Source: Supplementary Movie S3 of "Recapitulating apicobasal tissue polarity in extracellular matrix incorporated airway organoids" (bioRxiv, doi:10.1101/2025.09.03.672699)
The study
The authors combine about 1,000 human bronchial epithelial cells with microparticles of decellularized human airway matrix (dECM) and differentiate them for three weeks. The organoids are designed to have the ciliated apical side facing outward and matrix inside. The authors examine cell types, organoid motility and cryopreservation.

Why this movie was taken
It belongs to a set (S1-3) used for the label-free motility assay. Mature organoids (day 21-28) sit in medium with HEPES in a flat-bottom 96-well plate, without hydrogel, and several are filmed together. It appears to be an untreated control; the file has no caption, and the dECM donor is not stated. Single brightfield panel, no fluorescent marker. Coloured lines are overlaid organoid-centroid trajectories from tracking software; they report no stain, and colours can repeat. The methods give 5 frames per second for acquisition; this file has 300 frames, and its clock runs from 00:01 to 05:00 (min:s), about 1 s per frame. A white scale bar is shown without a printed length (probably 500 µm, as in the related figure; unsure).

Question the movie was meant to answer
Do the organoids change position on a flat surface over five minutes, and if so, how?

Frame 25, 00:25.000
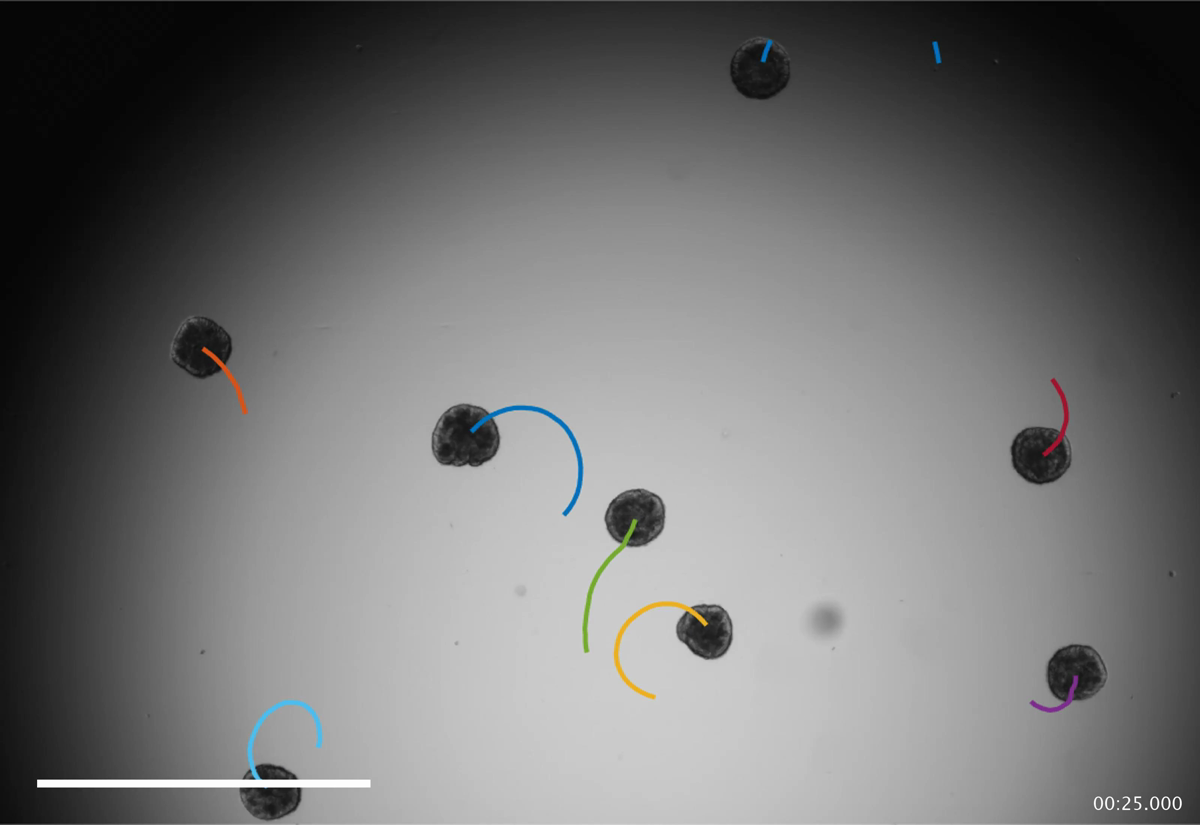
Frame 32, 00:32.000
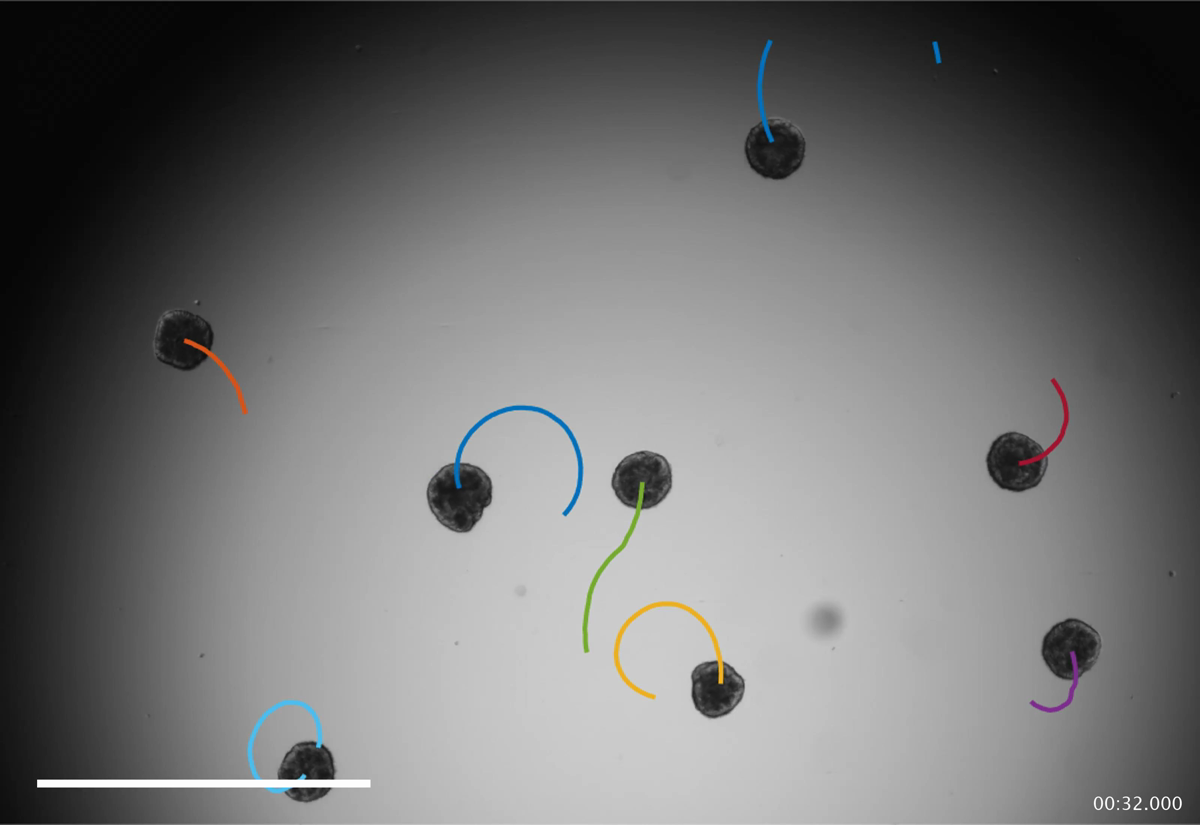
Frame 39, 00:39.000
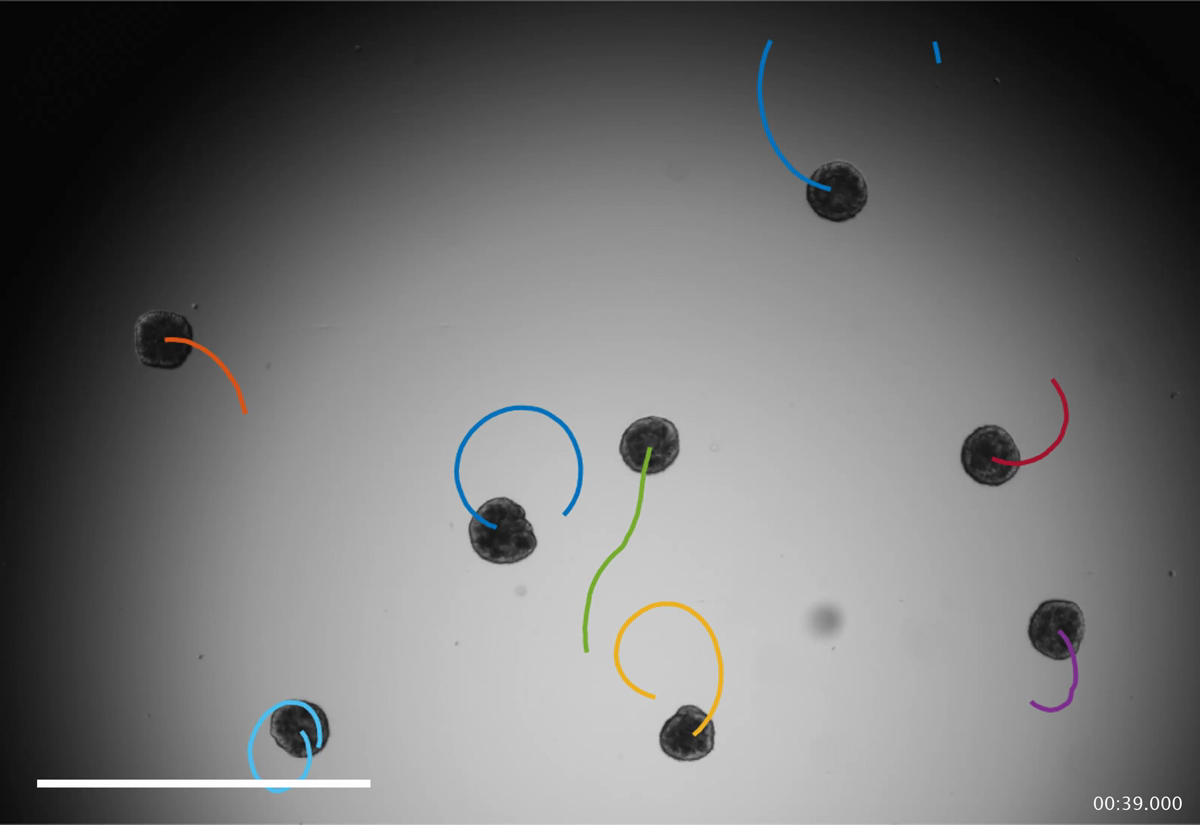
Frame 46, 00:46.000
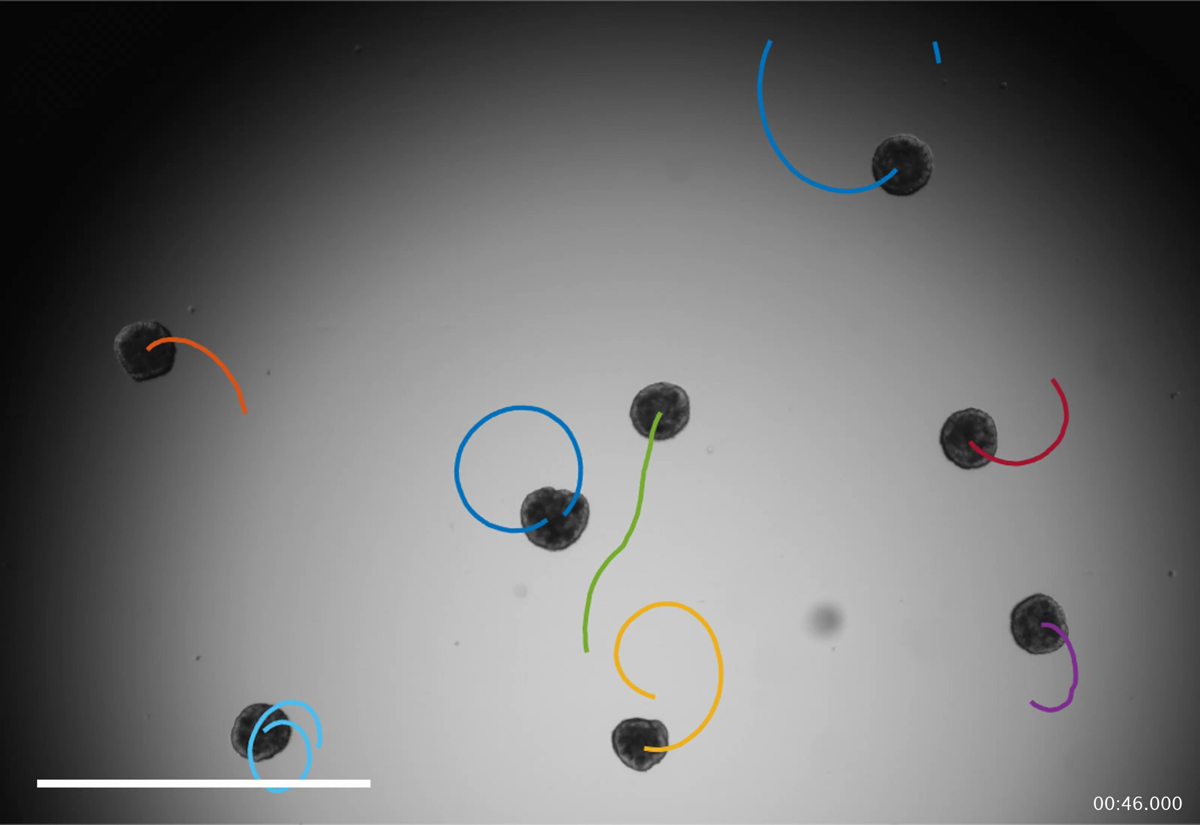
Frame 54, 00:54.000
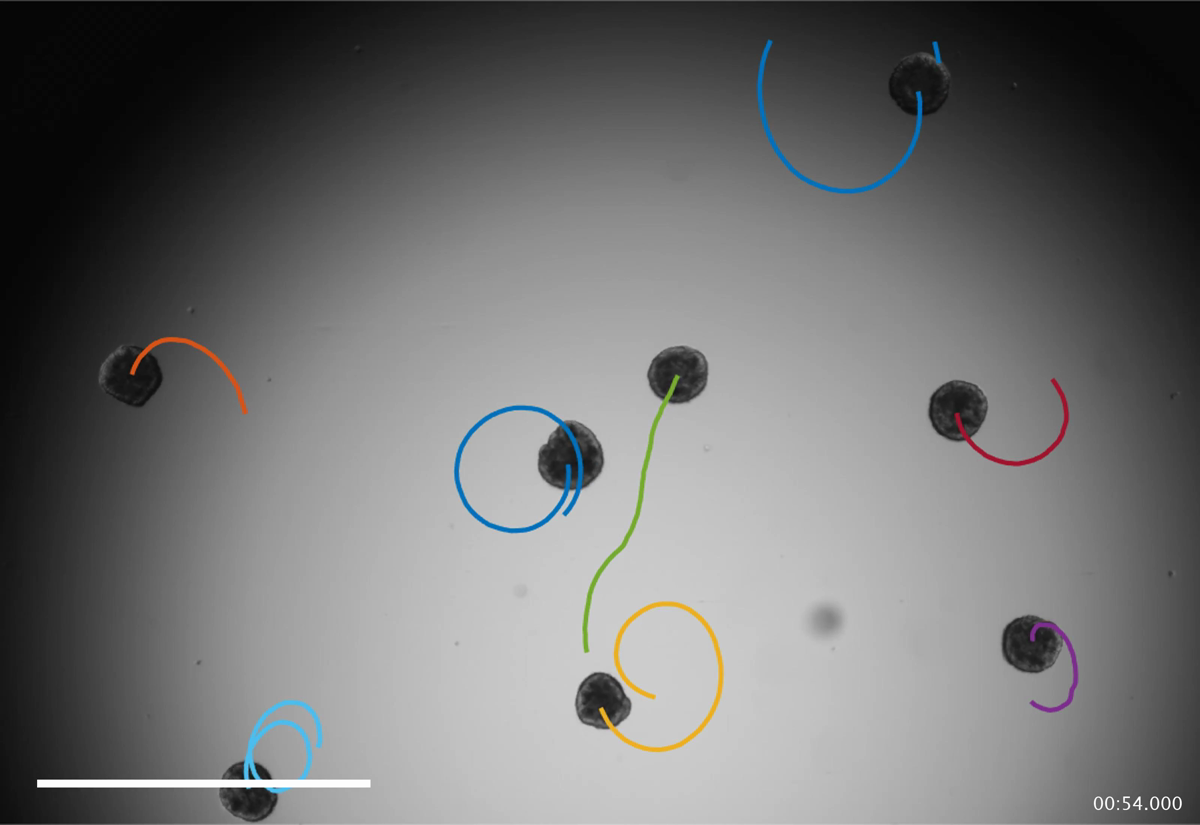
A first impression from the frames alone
Lobed organoid's laps lengthen steadily while its speed holds, so its turning seems to weaken selectively. Seen in the frames: it tops its loop near frames 19, 71, 127, 187 and 254, so laps last about 52, 56, 60 and 67 s (within a few seconds). Loop-bottom passages give the same trend, about 55, 57, 64 and 70 s. The loop widens from about 2.2 to 2.8 body diameters, so path speed stays near 0.12 diameter per second while turn rate falls by roughly a fifth. The notes report this orbit only as shifting sideways and down. Uniform drift can displace and stretch a loop but should not lengthen the period of a body with constant spin. The central organoid keeps 43-46 s laps in the same medium, so cooling or general fatigue is unlikely. Inference: one ciliated patch that supplies mainly torque may be weakening, the organoid may be tilting slowly, or mucus may be adding rotational drag.

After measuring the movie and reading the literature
Organoid turns ever slower without slowing down
One cilia-driven airway organoid circling on a flat surface turned about 29% more slowly over four minutes at nearly unchanged speed; of ten comparable organoids in five movies, two widened their circles like this, one tightened them and seven changed by less than 20%.

The limits first. Cilia are not resolved here, body angle was measured in only one drifting organoid, and most comparable organoids do not drift: 7 of 10 with near-constant speed changed lap time by less than 20%.

A ciliated sphere on a flat floor usually runs in circles: its cilia sum to a net push and a net twist, and their ratio sets the loop size. The question was whether one lobed organoid loses twist while keeping push.

In motion, it does. Tracked in all 300 frames, its laps lengthen, for example 52, 57, 60, 68 frames. Excluding the first 40 frames, when a neighbour was first in near contact, turn rate falls 29% and speed 3%, the latter within error. Whole-lap speed varies somewhat more, up to 7%, and the decline is uneven, nearly flat over frames 61-180. Body angle, read from texture and outline, agrees: spin falls from 6.8 to 4.8 degrees per frame, and travel stays locked to the body within about 4 degrees in block means. Registration is poor in single frames. The central organoid shows no significant spin trend.

The interpretation is only partly supported. Whole-well cooling and tracking drift are contradicted for this organoid, and added drag is unlikely because travel should slow too. A 45-degree tilt is unlikely, but a small or temporary tilt or altered floor gap is open: first and last derotated views match well (0.87) while middle ones match less (0.53-0.75). 'One patch is weakening' goes beyond the data. Of the ten comparable organoids in S1, S2, S3, S7 and S8, three drift by more than 20%: this one and one in S7 widen, one in S2 tightens (67 to 49 frames) before it kinks and stalls. The S7 path also has kinks. The sign is therefore not fixed, and three cases cannot show whether it is random. I favour, as inference, a slow change of net torque or of its coupling to the floor.

The preprint prints this field in Fig. 5C, with the widening loops, but plots only mean velocity. The nearest paper opened, on AggreBots, measures translation and rotation separately and compares averages between designs; Anthrobots persist in circling with rare class switches. Drift of spin at steady speed within one body is what remains, and the group's 2022 paper is unread.

A test: film isolated organoids longer at high speed, map beating on the floor-facing side, and measure spin in every body.

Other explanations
1. Small tilt or change of floor gap (about 25%; not separable by this movie). For: needs no change in beating. Against: interior texture of frames 1-50 and 251-300 correlates at 0.87; projected area changes little (2340 to 2262 px, minimum 2212); a pure cosine tilt would need about 45 deg (inference). Weakness of this test: middle blocks correlate only 0.53-0.75, probably from overlay and registration error, so a modest or temporary tilt is not excluded.
2. Neighbour flow or recovery from early contact (about 10% for a contribution). For: highest turn rate during contact. Against: decline continues to the end; with inverse-square distance to the central organoid included, the time trend is -0.76 +/- 0.09 deg/frame per 100 frames and the distance term 1.7 +/- 1.6. Only that neighbour was modelled.
3. Mucus or debris drag (about 5%). Against: should slow travel too. A transparent strand would not be seen.
4. Whole-well cooling or fatigue (about 3%). Against: central organoid shows no significant spin trend.
5. Tracking, overlay or drift artefact (about 2%). Against: body texture and centroid path agree; uniform drift cannot alter body spin.

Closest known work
Nearest: PMC12467051 (AggreBots; opened, passages). Same: human airway CiliaBots on a flat plate, 'progressing spiral' motion, translational speed, body rotational speed and curvature measured separately, and tissue layout shifts them differently. Differs: averages per organoid compared between designs. Left as new: spin drifting within one body at nearly constant speed, not seen in the passages read.
PMC10811512 (Anthrobots; opened): circular state persists at 92.1% between 30-s periods, with class switching; no continuous curvature drift inside the circular class in the passages read.
PMC12376695 (Anthrobot life cycle; opened): uses mean and spread of angular speed per trajectory; no such drift in the passages read.
Seen in search only, not opened: PMC5070036 (Volvox squirmers with swirl), PMC13507971 (protocol for the same organoids). The group's 2022 iScience rotating-organoid paper (ref. 18) was not found and is unread, so priority is not settled.

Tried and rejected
First segmentation gave no output, replaced. Unconstrained lag-3 spin estimate slipped late. Orange organoid (turn -26%, speed -25%) rejected as support: noisy and proportional. Purple organoid (73 to 90 frames, speed -13%) not counted: two laps only and partly proportional. S1 (443,590): turn rate fell to 4.66 deg/frame in its last 50 frames, but full laps are steady (63, 57, 58, 59), so not counted. S2 (835,204), S2 (274,596) and S7 (481,88) excluded from the ten because speed changed by more than 15%; the last shows the converse, speed +52% at steady laps (54 to 56). S8 circlers at (446,487) and (569,479) are within the ten although neighbours come close (59-91 px). Body spin in the S2 and S7 organoids, ciliary beat, and spin in isolated organoids: not run or not possible. 'Selectively weakening patch' rejected as untested. Physical rates assume about 1 s per frame; ratios do not.

